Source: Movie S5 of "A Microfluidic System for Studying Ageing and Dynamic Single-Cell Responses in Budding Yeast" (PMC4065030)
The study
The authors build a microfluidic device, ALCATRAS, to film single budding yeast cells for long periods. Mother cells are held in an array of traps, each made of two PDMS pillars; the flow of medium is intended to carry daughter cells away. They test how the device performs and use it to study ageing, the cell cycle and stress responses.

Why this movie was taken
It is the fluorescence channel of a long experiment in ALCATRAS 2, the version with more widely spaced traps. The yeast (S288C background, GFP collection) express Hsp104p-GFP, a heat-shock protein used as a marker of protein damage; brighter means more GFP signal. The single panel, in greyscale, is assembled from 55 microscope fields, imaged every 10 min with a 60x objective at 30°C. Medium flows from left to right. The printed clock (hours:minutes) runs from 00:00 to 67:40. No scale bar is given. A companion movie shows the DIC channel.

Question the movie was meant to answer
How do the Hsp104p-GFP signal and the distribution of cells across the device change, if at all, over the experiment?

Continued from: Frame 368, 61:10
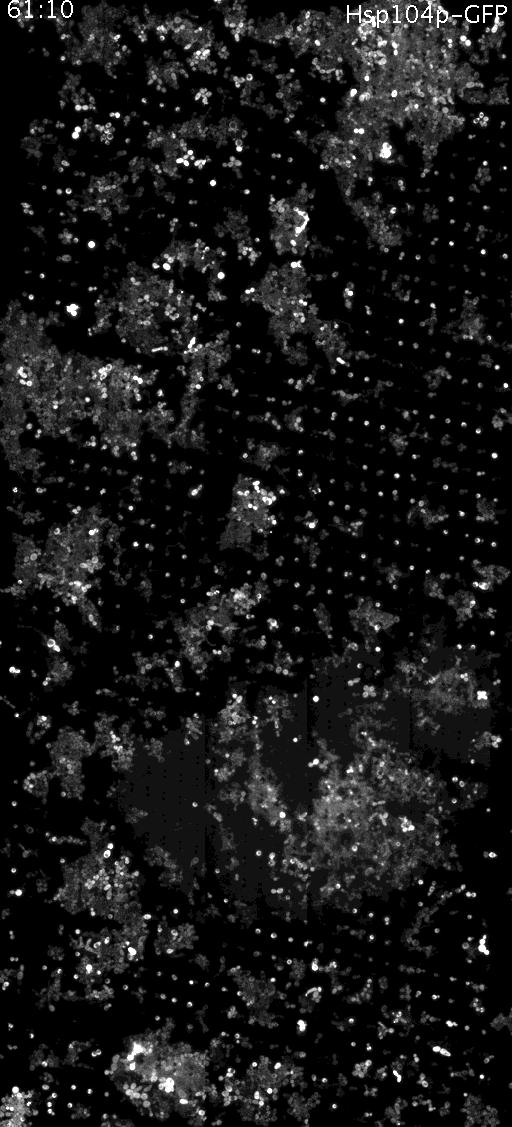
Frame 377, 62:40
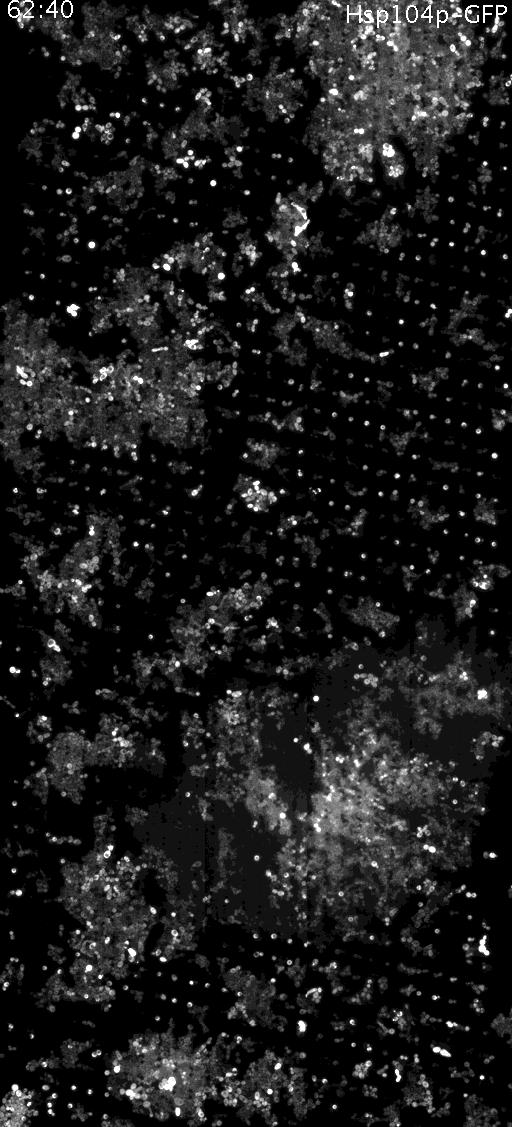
Crowded yeast in the band now show stronger evidence of Hsp104p-GFP induction. Bright cells multiply along the colony's upstream face and inside it, most clearly from about 62:00, while many nearby isolated cells stay steady. That argues against display scaling and makes packing alone a weaker explanation than before. Restricted nutrients or waste build-up behind the obstruction could be raising chaperone expression, although arriving or rearranging bright cells could contribute.

The faint layer is now being stripped too: its upper upstream part progressively disappears, leaving dark gaps, while the rest persists. In the companion DIC movie the packed cells detach from these gaps and leave small groups behind in individual traps, almost without Hsp104p-GFP. The layer therefore comes away as colonies do, and some of its cells can be held by the traps.

Elsewhere, growth bridges the large upstream colony to its upper neighbour and thickens the upper outlet colony. Flow apparently strips the dim mass from a mid-device colony between 61:40 and 62:00, leaving bright cells around the traps, and the lowest large colony loses much of its bright upstream arc. Isolated mothers show no clear rise.

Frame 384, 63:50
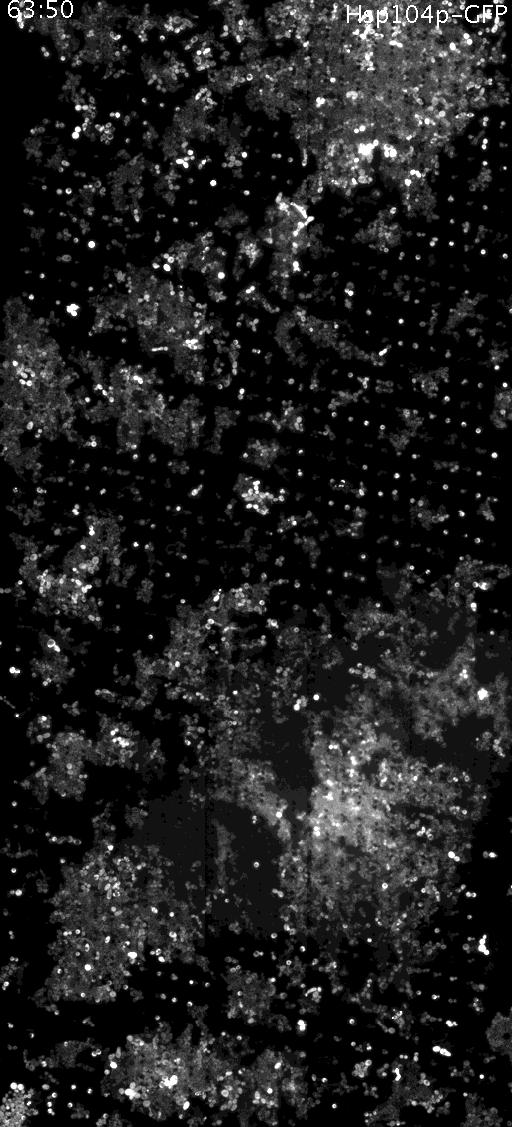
Crowded yeast are now being redistributed faster than they could divide. The largest upstream colony holds until 63:00, then loses its dim middle by 63:20, leaving separate lobes, as expected from washout. Over the same twenty minutes, dim cells appear across the gap along the band's upper upstream margin. That is too quick for division alone, so they probably drifted in from neighbouring clusters. Inside the band, a few bright cells shift sideways to the main flow toward a stationary bright cell, suggesting that the obstruction diverts flow locally or that growth pushes cells.

Hsp104p-GFP rises further and more evenly in the band's dense core, while the upstream arm dims. The bright cells on the upstream face stop clearly multiplying, so packing or rearrangement again competes with induction. Bright cells also spread along the lower edge of the upper outlet colony, by local induction or arrival.

The lower upstream colony fills its internal gap. The faint layer mostly persists, and isolated mothers show no clear rise.

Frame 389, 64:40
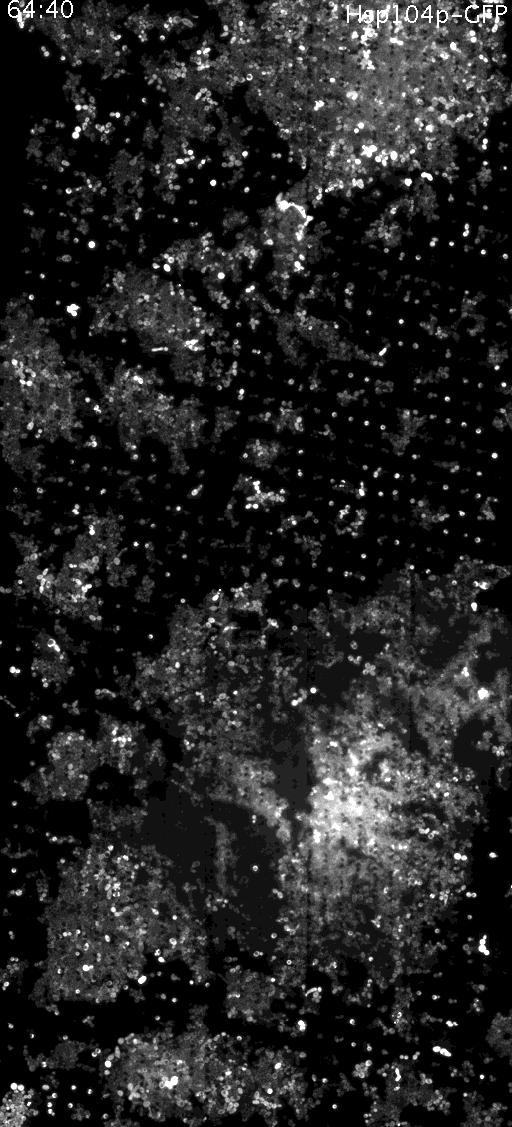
The dense yeast in the band keep gaining Hsp104p-GFP signal, and this rise looks progressive, not like flicker. The core brightens stepwise from about 64:10, becoming a broad glow, while very bright cells nearby and isolated mothers elsewhere show no comparable rise. Local induction, perhaps from nutrient shortage or waste build-up, therefore remains plausible. However, the glow blurs the cells together and the adjoining faint layer also lightens slightly, so stacked cells adding out-of-focus light could explain part of it. A diffuse rise also says nothing about whether Hsp104p is on aggregates.

Around the core, yeast spread into the outlet-side gap, narrowing it by division or drift. Near the upper outlet, the large colony's compact bright group disperses along its lower edge, while dim cells beneath it disappear. That favours rearrangement over new induction there. Upstream, the neighbouring large colonies draw apart as the cells between them are lost, probably by washout.

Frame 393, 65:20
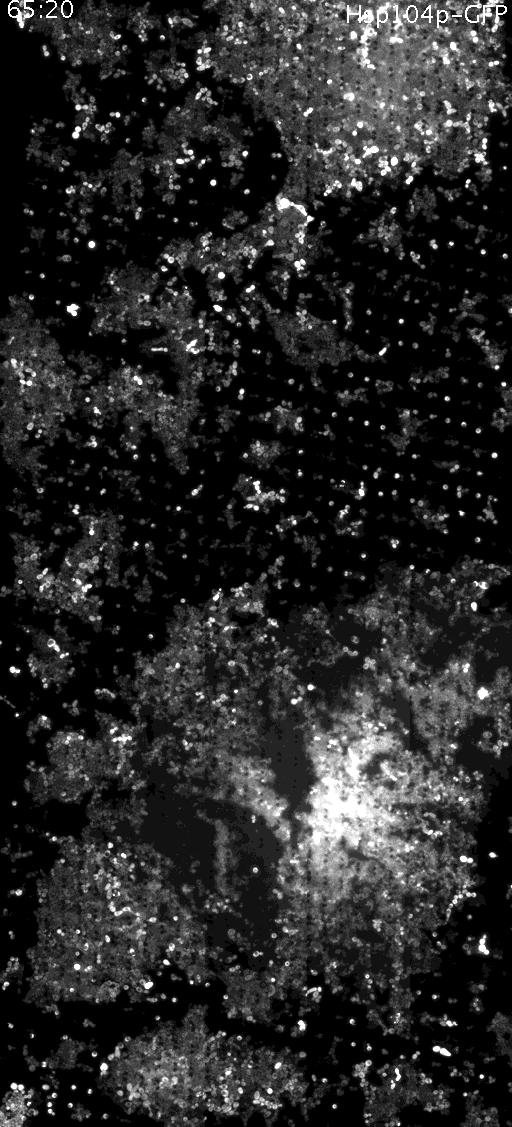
The yeast in the band's dense core gain Hsp104p-GFP signal at every step, until the display saturates by 65:20 and hides further increases. The core brightens far more than it expands in these forty minutes, while isolated mothers stay steady, so spread by division cannot account for it. Chaperone induction behind obstructed flow remains plausible, because yeast can raise Hsp104p within tens of minutes of stress. However, the faint layer beside the core also lightens, so stacked cells and scattered light probably contribute. The upper outlet colony brightens slightly too, but its dim fringe below is largely lost.

Upstream, dim yeast are redistributed, not simply lost. From about 65:00 they extend in a column across the main flow from the mid-upstream colonies, and by 65:20 the upper of these has lost much of its middle. That is too fast for division, so diverted flow or crowding probably moved them. A bright chain appears at the band's lower outlet margin by 65:20, abruptly enough to suggest arrival rather than induction.

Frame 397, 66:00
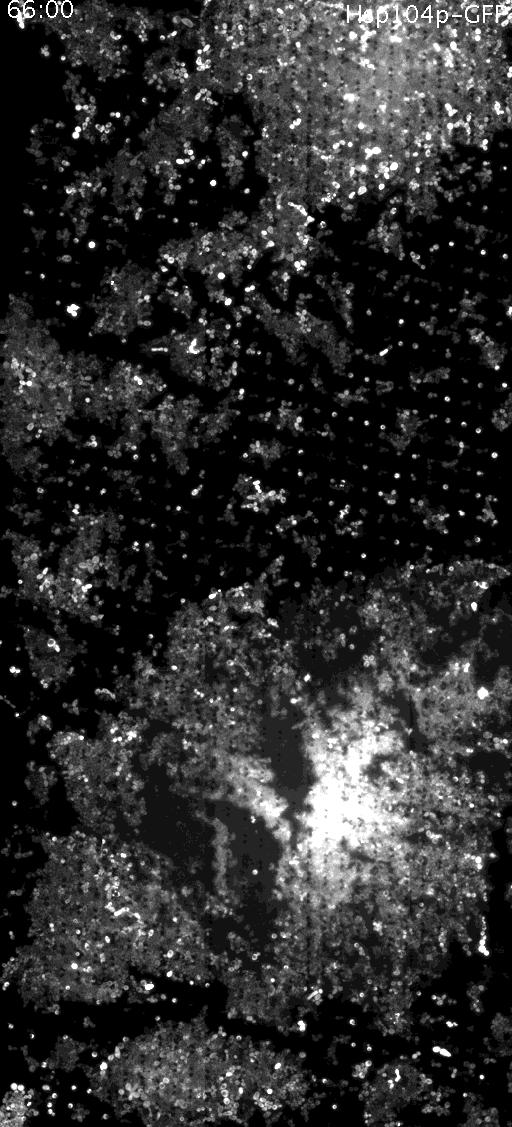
The yeast in the band's dense core gain still more Hsp104p-GFP signal, and the rise now spreads into neighbouring cells. The saturated zone doubles in forty minutes, and the smaller group facing it across the faint layer brightens too, while many cells toward the outlet stay moderate and isolated mothers hold steady. A gradient centred on the thickest crowding would fit chaperone induction where medium is most restricted, but stacked cells and their scattered light would have the same geometry, and saturation hides cell-level differences.

The colony's outlet margin advances within the first ten to twenty minutes, too fast for division alone, so cells probably slid or were carried there. The bright chain seen at 65:20 is already gone by 65:30, supporting movement over induction. From 65:40 a line of moderately bright cells lodges just upstream of the very bright group that has sat near the outlet since 42:10, and the advancing margin closes on that group. Together they look like one bright chain, but its brightest part is an old, trapped group and not newly induced cells.

Elsewhere, the upstream column breaks up, mainly by 65:50, probably through washout. Dim cells partly fill the gap upstream of the upper outlet colony, while the lower upstream colonies pack more tightly.

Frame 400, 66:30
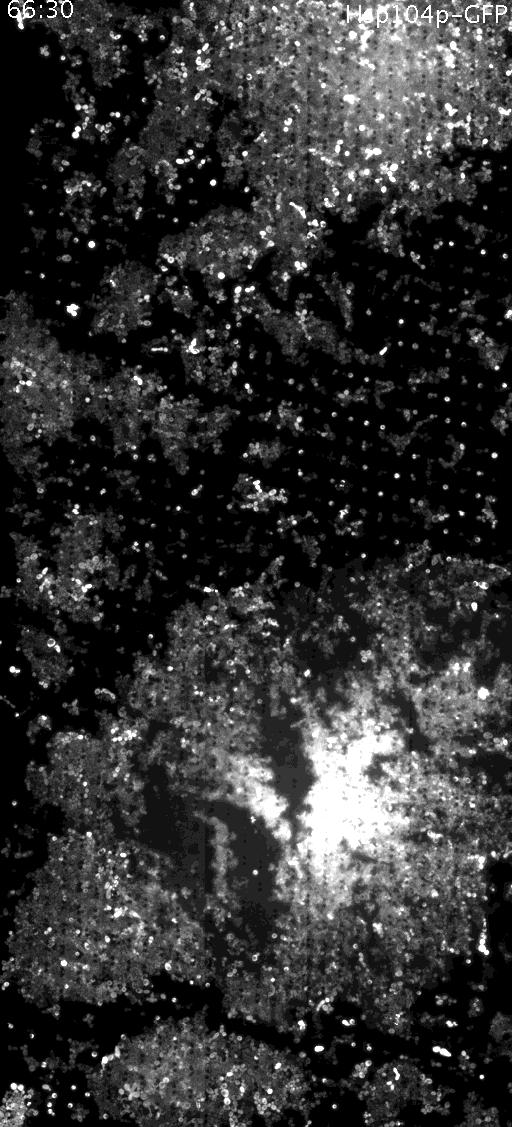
The yeast in the band's dense core keep gaining Hsp104p-GFP signal, but over these thirty minutes the gain comes mostly from brightening in place. The saturated zone widens at each step and the group facing it brightens across the faint layer, while the main gaps between them keep nearly the same outline. Division or migration alone would not do that. Chaperone induction in restricted medium, or cells stacking vertically out of view, remain the main candidates. The upper outlet colony also develops a slightly stronger central glow, so the effect may belong to thick colonies generally. Isolated mothers stay steady, arguing against display scaling.

The bright chain on the band's outer margin holds its position, unlike the short-lived one at 65:20. Its brightest cells are the group trapped near the outlet since 42:10, and the recently arrived cells beside them have lodged against it.

Upstream of the upper outlet colony, dim cells close most of the remaining gap by about 66:20, joining it to its neighbours. That is too quick for division alone, so drifting progeny probably accumulated there.

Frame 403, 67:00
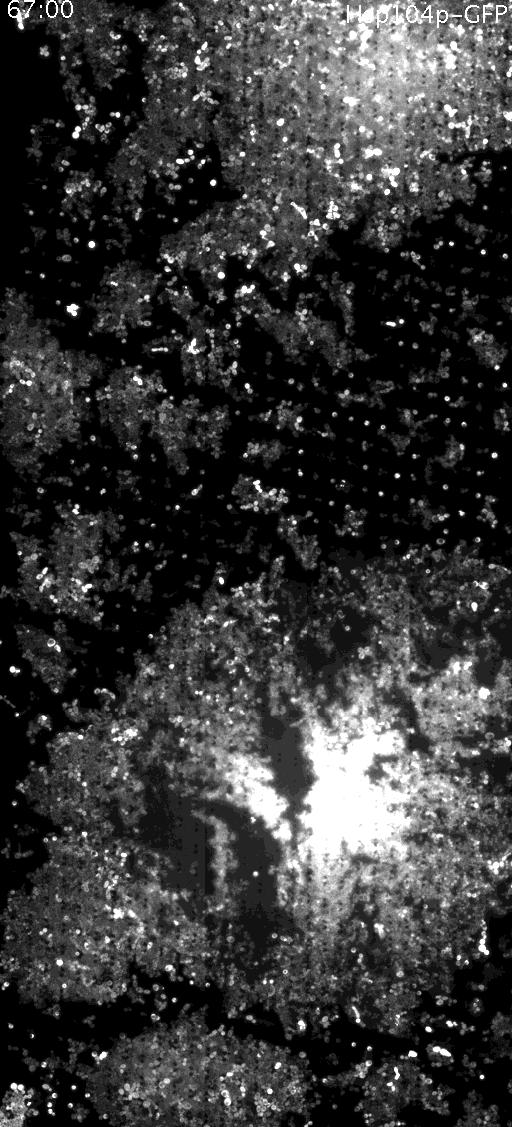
The yeast in the band's dense core still gain Hsp104p-GFP signal, and the rise reaches toward the cells below it. The saturated zone widens by about 40% in thirty minutes and the glow beneath extends step by step, while isolated mothers stay steady. The faint layer nearest the core lightens too, so scattered light from stacked cells probably adds to any chaperone induction. The upper outlet colony, far from the band, brightens by about 15% over the same half hour, so the rise is not peculiar to this one obstruction.

Around the core, movement reshapes the colonies faster than growth. Yeast at the lower end of the faint layer are displaced or lost by 67:00, leaving it a sharper edge. A bright elongated chain at the band's lower margin swings through a wide angle while staying near one place, probably tethered at one end in locally shifting flow. The bright chain on the outer margin stays lodged.

Upstream, the large mid-upstream colony separates from its neighbour between 66:50 and 67:00 as the dim cells bridging them disappear, an abrupt loss that fits washout.

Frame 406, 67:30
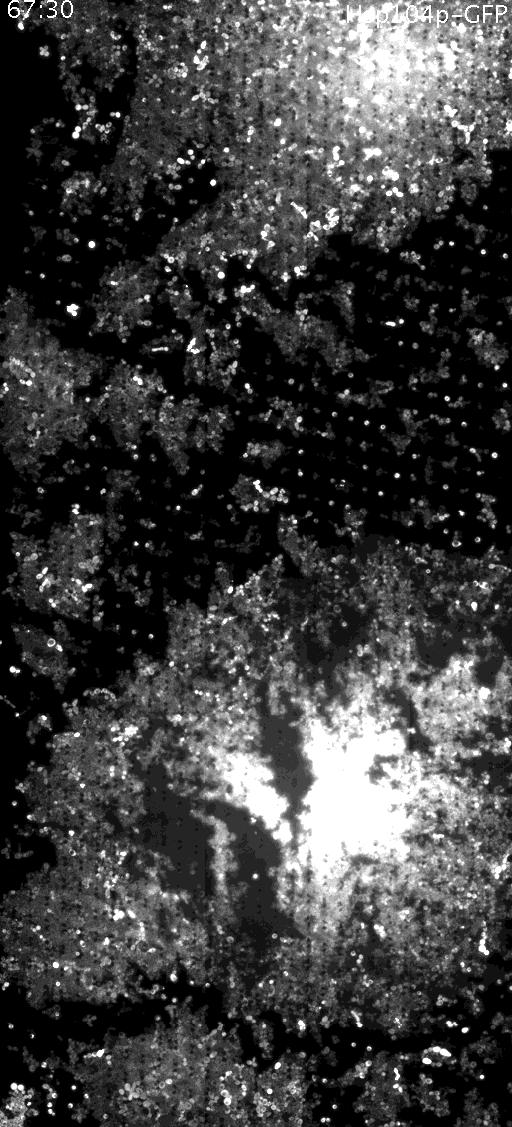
The yeast in the band's dense core continue to gain Hsp104p-GFP signal without any sign of slowing: the saturated zone widens by about another 40% in thirty minutes, and the group facing it fills in, with the gaps between them nearly unchanged, while isolated mothers stay steady. Saturation still hides what the core's own cells are doing. The upper outlet colony's central glow strengthens and widens faster than before, and its centre begins to saturate by 67:30, supporting an effect of thick colonies generally. Restricted medium inducing the chaperone or vertically stacked cells adding light would both fit.

Flow keeps reshaping colony edges. By 67:10 dim cells are lost between the upper outlet colony and the small cluster upstream of it, and the open channel persists, as expected from washout. At the faint layer's lower end, the sharp, pointed border with the yeast becomes more distinct, so the layer stays while yeast are displaced around it. The bright chain at the band's lower margin changes shape again without leaving, consistent with tethering.

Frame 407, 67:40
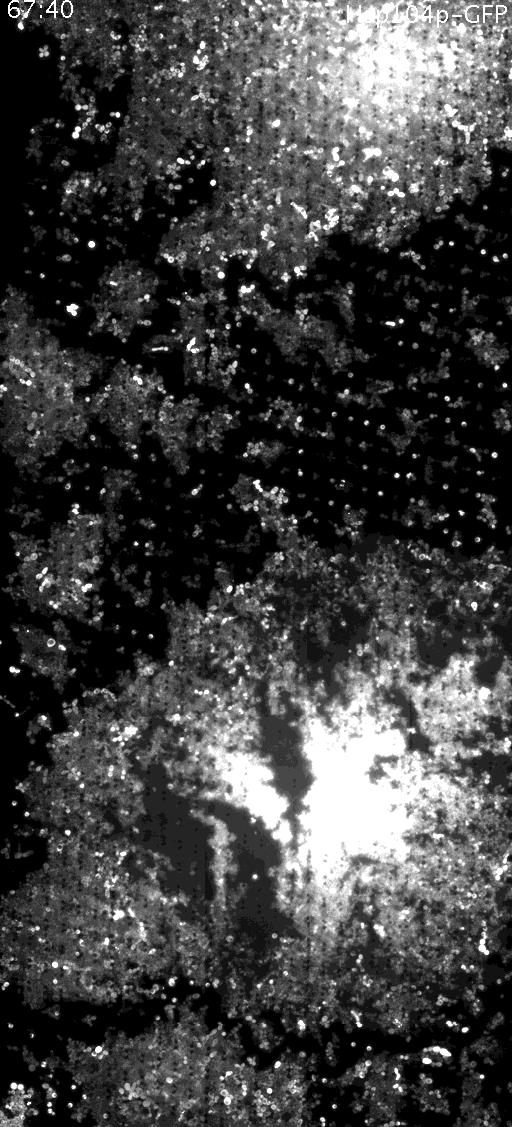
Drifting yeast probably make most of the changes in this last ten minutes, joining colonies faster than division could. Dim cells now link a mid-device group of bright cells to the upper edge of the band, while the bright cells stay in place, as expected if passing progeny lodge behind trapped founders. Dim cells also thicken a small column higher up and partly refill the channel upstream of the upper outlet colony.

The dense core's saturated zone still widens, by about a tenth in ten minutes, and the upper outlet colony's glow also grows, so neither has visibly reached a plateau. The faint layer keeps its outline, and isolated mothers show no clear rise.

Over the whole experiment, retained progeny turned a mostly regular array of mothers into crowded colonies. Hsp104p-GFP rose in two ways. Strongly signalling cells spread among ordinary traps, from under a tenth of them at 08:30 to nearly a third by about 42:10, as would be expected if many mothers age. Later the thick colonies brightened as a whole, through chaperone induction, stacked cells or both, which is not clear evidence of ageing-related damage.

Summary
Flow carries nutrients to trapped yeast mothers and should remove their daughters, so the array stays orderly only while washout keeps pace with division. Uneven loading at 00:00 gives way by 08:30 to mostly single cells or small groups. Progeny then accumulate at a few traps by 17:00 and across the lattice by 42:10–51:00. Most growing colonies are dim, as expected if division dilutes Hsp104p-GFP, with very bright cells scattered among them. Flow repeatedly strips colonies, sometimes within twenty minutes. Among trapped cells, strongly signalling ones rise from under a tenth of traps at 08:30 to nearly a third by 42:10, then level off. By 56:10 a broad band of packed cells, partly almost without Hsp104p-GFP, fills the lower half and probably obstructs flow. The band's dense core brightens from about 59:10, begins to saturate the display by 65:20 and is still widening at 67:40; the upper outlet colony develops a similar glow. Chaperone induction in restricted medium and light from stacked cells could both contribute. The blank at 42:20 was missing data.

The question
The movie answers the distribution part clearly and the Hsp104p-GFP part mostly. Cells go from a lattice crowded upstream (00:00), through occupied traps with scattered colonies (42:10), to large masses that bury many traps (59:10–67:40). The typical trapped cell brightens until about 01:20 and dims until about 17:00; then the brighter half rises until about 42:10 while the dimmest quarter hardly changes. The rise occurs across the device and persists where traps are uncrowded, so display scaling or crowding cannot explain it. In other work, overall Hsp104p-GFP rises in ageing mothers (PMC5425278), so ageing fits, but cell identity was not followed, and damage aggregates are not resolved. After 59:10 the further rise belongs to thick colonies, while isolated bright cells stay steady.

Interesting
First, the thickest colonies glow from their centres (65:20, 67:40). This could mean Hsp104p induction by nutrient shortage or waste. I am confident of the pattern, not the cause; unsaturated confocal stacks, a constitutive reporter and restored flow could separate induction from cell stacking.

Second, the faint layer between the yeast (59:10–67:40) consists of packed cells in the companion DIC movie, smaller than the fluorescent yeast, with almost no Hsp104p-GFP. Its area doubled about every two and a half to three hours before 56:10. I am confident it is cellular, not whether it is a GFP-negative or low-expressing yeast lineage or a contaminant. Plating, sequencing of the outflow, or DNA staining would test this.

Third, very bright cells sit beside dim ones, and the survivor of a static pair stays single to 67:40, its signal creeping upward for more than a day. Slow division may let chaperone accumulate, or damage may halt division. I am fairly sure of the heterogeneity; the slow gain makes an intact arrested cell more likely than a dead one, but does not prove it. High-magnification tracking with a viability dye, bud counts and an aggregate marker could distinguish these.

